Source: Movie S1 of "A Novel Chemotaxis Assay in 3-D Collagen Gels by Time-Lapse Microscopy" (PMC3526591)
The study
The authors build a reusable viewing chamber in which a soluble factor diffuses from a reservoir through a porous membrane into a collagen gel containing cells. They test it with neutrophils freshly isolated from the blood of healthy human donors and with the chemokine interleukin-8 (IL-8), tracking the same cell population before and after IL-8 is added.

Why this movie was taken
It is the example recording of the assay. Neutrophils are embedded in a 3D type I collagen gel (2.2 mg/ml) at 37°C and 5% CO2, imaged with a 10× objective about 2 mm from the membrane. No fluorescent marker is described for the cells; the images are greyscale. Each frame is a Z projection of 5 layers 20 µm apart, at reduced resolution, about one frame every 2 min. The printed clock runs from 00:02:24 to 01:53:29 (h:min:s). Scale bar 200 µm. The overlay is white before IL-8 and black after; IL-8 solution (50 µg/ml) goes into the reservoir at 30 min. The reservoir side is toward the bottom of the image. The donor (A or B) is not stated.

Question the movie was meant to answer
How do the neutrophils move before and after IL-8 is added to the reservoir, and does the amount or direction of movement differ?

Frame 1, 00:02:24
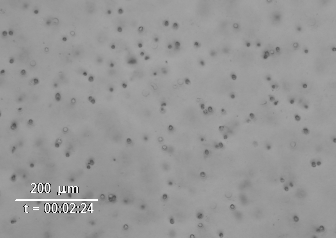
Human neutrophils, freshly isolated from blood, sit suspended in a mesh of type I collagen fibres, a simple stand-in for the connective tissue they cross on the way to infection. From other work, IL-8 (CXCL8) binds the G-protein-coupled receptors CXCR1 and CXCR2 on these cells. Gi signalling through PI3K and Rac then drives actin polymerisation at a leading edge, while RhoA and myosin II squeeze the rear. In 3D collagen the cells move this way largely without strong integrin adhesion, pushing through pores. IL-8 can raise speed alone (chemokinesis) or, if a cell senses a difference in receptor occupancy along its length, bias direction (chemotaxis). The chamber tests both on one population, as IL-8 diffuses from the reservoir below.

At this moment no IL-8 has been added, so this is the baseline. Most neutrophils are compact and round, roughly 10–12 µm across, with no consistent front or rear, as expected of resting, unpolarised cells. They are scattered through the gel without gathering toward the reservoir; a few touch in pairs or small clusters, probably from seeding. Bright-centred rings and blurred spots are likely cells at other depths. One frame cannot show motility, and some cells may already be primed by isolation.

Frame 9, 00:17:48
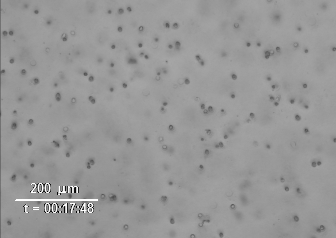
Before any IL-8, a minority of the neutrophils crawl while most stay put, so the baseline is low but not zero. Most cells hold their positions and rounded shapes for 15 minutes, which also argues against gel flow carrying the movers along.

The active cells wander and turn. In the lower left, one neutrophil travels about 40 µm toward the reservoir, then doubles back a similar distance; its change from bright ring to dark body fits movement in depth and supports the earlier focus reading. Another appears to come into focus, turns, and ends against a stationary neighbour. In the upper field a cell moves about 30 µm reservoirward to lie beside another, while a lower one shifts away. Active stretches run at roughly 5–15 µm/min.

Probably these cells were primed by isolation or by the gel, and their actin fronts form and re-form without an external cue. Both contacts could be chance encounters, and no shared direction is evident.

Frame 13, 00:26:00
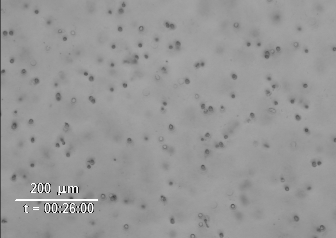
The neutrophils keep up the same low, undirected motility through this last stretch before IL-8 goes in: a minority crawl and most stay rounded and in place. In the lower left, one cell elongates and moves roughly 15 µm away from the reservoir, then rounds up and slips part of the way back. A nearby neutrophil travels about 25 µm away from the reservoir to overlap a bright-ringed cell. On the right, one heads reservoirward while another moves sideways.

The contact in the earlier note was not an endpoint: that neutrophil passes its stationary neighbour and emerges on the other side. Similar circling occurs in two upper-field pairs. In one of them the mover has lingered within about two cell diameters of its partner since about 00:06, changing sides repeatedly, so these contacts are loose but can last. The cells may be probing each other or simply using gel space already opened around a neighbour.

Short runs, rounding and reversals suggest actin fronts that form and collapse spontaneously. With no IL-8 yet and no common heading, this is random baseline migration.

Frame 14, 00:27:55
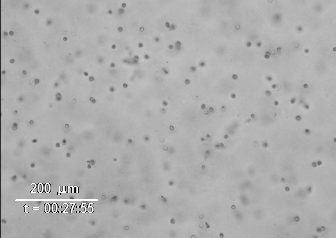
Still before IL-8, the neutrophils remain in their sparse baseline state: most hold position over these two minutes, while a few reshape or take short steps. In the upper field, one cell finally leaves the neighbour it has circled for about 20 minutes and moves about 14 µm obliquely toward the reservoir, roughly 7 µm/min, so the pair was held loosely rather than stuck together. In the lower left, an elongated cell rounds up almost in place, and another swings its long axis from upright to sideways while shifting only about 4 µm. A small projection or fragment stands out more clearly beside a third cell that stays put.

This reshaping without much travel probably reflects fronts that form but are not sustained, with no external cue to stabilise one. The reservoirward step is a single cell, not a trend.

The field brightens and many stationary cells become ring-like together, so this is a change of light or focus, perhaps from handling the chamber, and says nothing about the cells.

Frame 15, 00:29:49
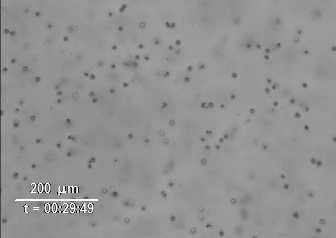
The neutrophils are still in their unstimulated state, with only seconds left before IL-8 is due. Even if the reservoir is already being filled, the factor could not have crossed 2 mm of gel, so nothing here is a chemokine response. In the lower left, two cells travel sideways, about 7 and 15 µm, and each now has a dark extension on the side it is heading toward. These are probably actin-rich fronts, though a blurred neighbour could add to either outline. Both run across the reservoir axis, while nearby sharply focused cells barely move, so a minority still crawls at up to roughly 8 µm/min.

The larger coordinated change is not migration: ring-like cells across the gel jump 10–15 µm away from the reservoir together, while many blurred dark ones shift about 10 µm the other way and sharply focused ones stay put. Opposite shifts on either side of focus, along the reservoir axis, point to a tilted light path or chamber, perhaps from opening or filling the reservoir. The shift also makes stacked cells appear to separate, so some contacts and partings I described earlier may be overlaps of cells at different depths.

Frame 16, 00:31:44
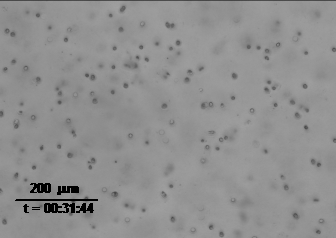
The overlay marks IL-8 as added, but the neutrophils still behave as at baseline: most hold position and a few crawl without a shared heading. The two lower-left cells that were extending sideways now part. One moves about 15 µm away from the reservoir, trailing or overlapping a small dark body. The other moves a similar distance obliquely toward it and ends compact with a short projection. Both run at about 7–8 µm/min, as before, while close neighbours shift only 2–3 µm together, which is frame or chamber displacement.

Their earlier extensions therefore did not set a lasting sideways course, consistent with actin fronts that are replaced or redirected without an external cue.

No response is expected yet. A protein of about 8 kDa typically diffuses only a few hundred micrometres in two minutes, and these cells lie about 2 mm from the membrane, so little IL-8 has probably reached CXCR1 or CXCR2. The single reservoirward run is not evidence of chemotaxis.

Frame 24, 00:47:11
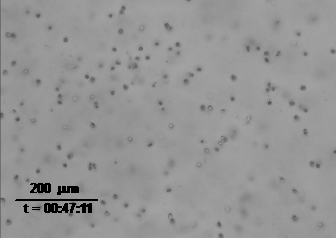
Previously quiet neutrophils begin to move late in this interval. Across the field, about 5% of cells take a step of more than 6 µm between frames until about 00:40, as before IL-8, but about 20% do so by 00:47. In the lower left, a cell still through about 41 min travels roughly 13 µm obliquely reservoirward. A ring-like cell above it distorts from about 43 min, and in the small cluster nearby one cell slides alongside its neighbour. A more active cell travels about 70 µm net toward the reservoir and sideways, reaching 9–10 µm/min as it passes a stationary neighbour. Another wanders back and forth, mainly sideways. These speeds lie within the baseline range.

This is probably early IL-8 priming. A protein this size should be very dilute 2 mm away, but with micromolar IL-8 in the reservoir, even a ten-thousandth is near receptor-activating levels. Gi signalling could then recruit resting cells. Spontaneous activation remains possible.

The interval as a whole has no common heading. The last steps lean weakly reservoirward, but ring-like cells also shift that way together by about 7–9 µm, partly reversing the earlier optical displacement, so the lean is uncertain.

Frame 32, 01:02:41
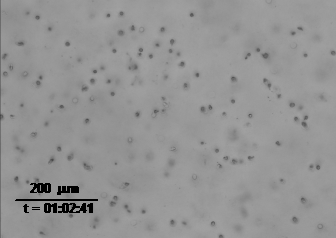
The neutrophils now appear to be responding to IL-8 directionally: more of them crawl, and most movers I can follow share a reservoirward heading. In the lower left, a cell runs about 115 µm toward the reservoir in under 10 minutes (about 12 µm/min), passing a neighbour on the way. One of the touching pair it passes leaves by 53 min and travels about 95 µm obliquely the same way, at about 6 µm/min. Two cells above make slower net advances of 40–50 µm. Nearby cells hold position, which rules out gel drift.

Top speeds remain near baseline; persistence is what changes. IL-8 is probably now activating CXCR1/2 more on the reservoir side, so Gi, PI3K and Rac keep rebuilding actin there while myosin II retracts the rear. This favours chemotaxis over chemokinesis alone, and supports early IL-8 recruitment in the last interval. The still cells may be less responsive, damaged or trapped in the mesh. Identities are less certain where cells pass closely.

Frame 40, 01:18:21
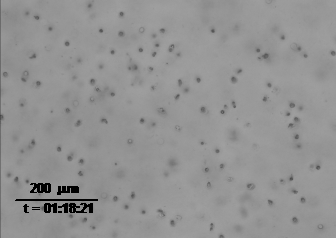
The neutrophils keep migrating with a reservoirward bias, but they steer loosely. In the lower left, one cell runs sideways to a stationary neighbour, rounds its far side by about 01:10, then turns toward the reservoir, netting about 75 µm at 5 µm/min. A touching pair parts: one member stays nearly in place while the other first slips about 20 µm sideways, then turns back and runs obliquely, ending about 50 µm nearer the reservoir by 01:14. Another cell entering from above covers about 55 µm the same way in 6 minutes, at roughly 9 µm/min.

Two others travel mainly sideways, and one advances about 25 µm, elongates and slips most of the way back. These are exceptions: across the field about three-quarters of the cells that travel still end nearer the reservoir, much as in the last interval. Steady neighbours exclude drift, so chemotaxis continues, superimposed on raised motility. In similar gels CXCL8 evokes both chemokinesis and chemotaxis, through partly different PI3K isoforms (PMC4320071).

The IL-8 difference across a cell 10 µm long is probably small, so CXCR1/2 signalling would bias which actin fronts survive rather than dictate each step. Collagen pores and neighbours may impose the detours.

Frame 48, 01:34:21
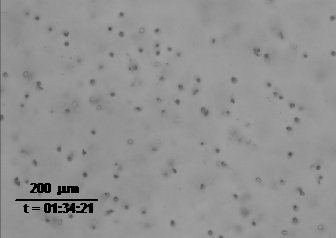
The neutrophils stay motile more than an hour after IL-8 was added, still with a reservoirward bias, though a weaker one: about two-thirds of the cells that travel anywhere in the field now end nearer the reservoir. They move in runs and pauses rather than marching steadily. In the lower left, one cell travels nearly 90 µm obliquely toward the reservoir in eight minutes, at 10–13 µm/min, and then touches a neighbour by 01:28. The two part by about 01:30, their identities uncertain after contact. Two more cells advance about 50 and 35 µm reservoirward, both nearly stalling from 01:24 to 01:28.

Another neutrophil moves about 85 µm almost purely sideways, fastest after 01:28 at about 8 µm/min, while one rounds a stationary neighbour on the side away from the reservoir. Steady neighbours exclude drift, so this supports mixed chemokinesis and chemotaxis.

The pauses probably mark leading edges collapsing and re-forming, or cells negotiating tight pores. Rising IL-8 may also occupy, desensitise and internalise CXCR1/2, which would keep cells active while blurring the directional cue; the movie cannot test this.

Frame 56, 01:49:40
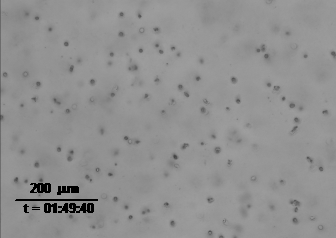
The neutrophils remain highly motile almost 80 minutes after IL-8 was added, but they now head in mixed directions. Across the field about a fifth of the cells still travel more than 12 µm in eight minutes, yet moves toward and away from the reservoir are evenly balanced. In the lower left, one runs obliquely reservoirward by about 100 µm, reaching 13–14 µm/min between pauses. Another first drifts sideways and away, then turns and covers about 70 µm toward the reservoir, ending beside a stationary neighbour.

Others oppose that heading: one ends roughly 50 µm farther from the reservoir than at 01:36, and a cell in the upper field travels about 80 µm, mostly sideways, between two still neighbours.

Two cells approach one stationary ring-like cell from opposite sides, one overshooting before it turns back. Neutrophils elsewhere attract each other with leukotriene B4, but this may be chance.

Strong movement with lost steering fits continuing chemokinesis under a weaker directional cue, probably from a flattening IL-8 gradient, or from receptor saturation or desensitisation. In zebrafish, Cxcr1 is promptly desensitised and internalised while Cxcr2 stays on the surface and sustains exploratory motion (PMC6856356). The movie cannot separate these causes.

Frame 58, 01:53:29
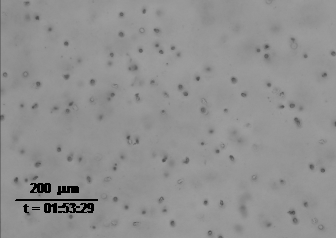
The neutrophils end the recording highly motile but without a shared heading. In the lower left, two cells run about 35–40 µm toward or obliquely toward the reservoir, while one moves some 30 µm directly away. One member of a touching pair leaves sideways by about 40 µm while its partner stays put. All travel at roughly 8–10 µm/min, and still neighbours exclude drift.

The two cells flanking the stationary ring-like cell close into one compact outline by 01:51, then lie on either side again by 01:53. They either retreated or swapped sides. This brief encounter, possibly only an overlap in depth, gives no sign of swarming.

Across the movie, IL-8 was followed by a roughly fivefold rise in the share of cells that travel, and by a loose reservoirward bias that lasted about 45 minutes and is no longer evident. CXCR1/2–Gi signalling probably sustains actin-driven motility while steering is lost. An IL-8-free control would be needed to rule out time in the gel as a cause of the rise.

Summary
Neutrophils crawl through collagen by building actin at the front and squeezing the rear with myosin II. From other work, IL-8 acting on CXCR1/2 promotes this and can steer it. From 00:02 to 00:30, most cells stayed round and in place, while a minority made short runs and reversals at roughly 5–15 µm/min with no common heading. IL-8 went into the reservoir at 30 min, with no immediate response, probably because it had to diffuse about 2 mm. From about 00:43 quiet cells began to move: the share stepping more than 6 µm between frames rose from about 5% to 20% by 00:47 and to about 30% by 01:01. From 00:47 to 01:03 about 80% of the cells that travelled ended nearer the reservoir, one by about 115 µm at 12 µm/min. The bias held to about 01:18 and was weaker to 01:34, with pauses, detours and sideways runs. From 01:34 to 01:53 cells stayed motile but headings were mixed. Many cells still held position, so gel drift does not explain these runs. A collective shift near 00:30, partly reversed by 00:47, was probably optical or mechanical.

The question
The movie answers largely, for one gel. Before IL-8 (00:02–00:30), only about 4% of cells travelled more than 12 µm in eight minutes, without shared direction. Afterwards 18–26% did, and runs became straighter, while typical mover speed stayed near 5–6 µm/min, so the amount of movement differs mainly in recruitment and persistence. Direction differs most clearly between 00:47 and 01:18, when three-quarters or more of the travelling cells moved reservoirward; about two-thirds did to 01:34, and only about half at 01:34–01:50. Both the increase in motility and the temporary bias appear across the field, not only in the lower left. With no IL-8-free control, time in the gel could contribute to the rise in motility, though it would not readily explain a bias toward the reservoir. Overlapping depths and close passes also make some identities uncertain.

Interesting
1. Some neutrophils hold position from the first frame to the last while neighbours travel tens of micrometres. They may be dying, trapped or low in CXCR1/2. I am confident that they stay put, but not why. Viability dye, receptor staining and a second attractant such as fMLP would help.

2. The reservoirward bias fades after about 01:34 while motility persists. I am fairly confident of the fading, which shows across the field, but not of its cause. The gradient may flatten, IL-8 may saturate or desensitise CXCR1/2, or cells may release competing signals. In zebrafish, Cxcr1 is quickly internalised while Cxcr2 sustains exploratory motion (PMC6856356). Measuring a fluorescent tracer of similar size, imaging receptors, and renewing the gradient would separate these.

3. Moving cells repeatedly pass close around stationary ones, before and after IL-8. One circled a neighbour for about 20 minutes before IL-8, and two flanked the same ring-like cell near 01:50. They may use space opened in the collagen or sense leukotriene B4, but chance or overlap in depth could suffice. My confidence is low. Test with 3D confocal imaging of cells and fibres, comparison with randomised tracks, and LTB4 receptor blockade.

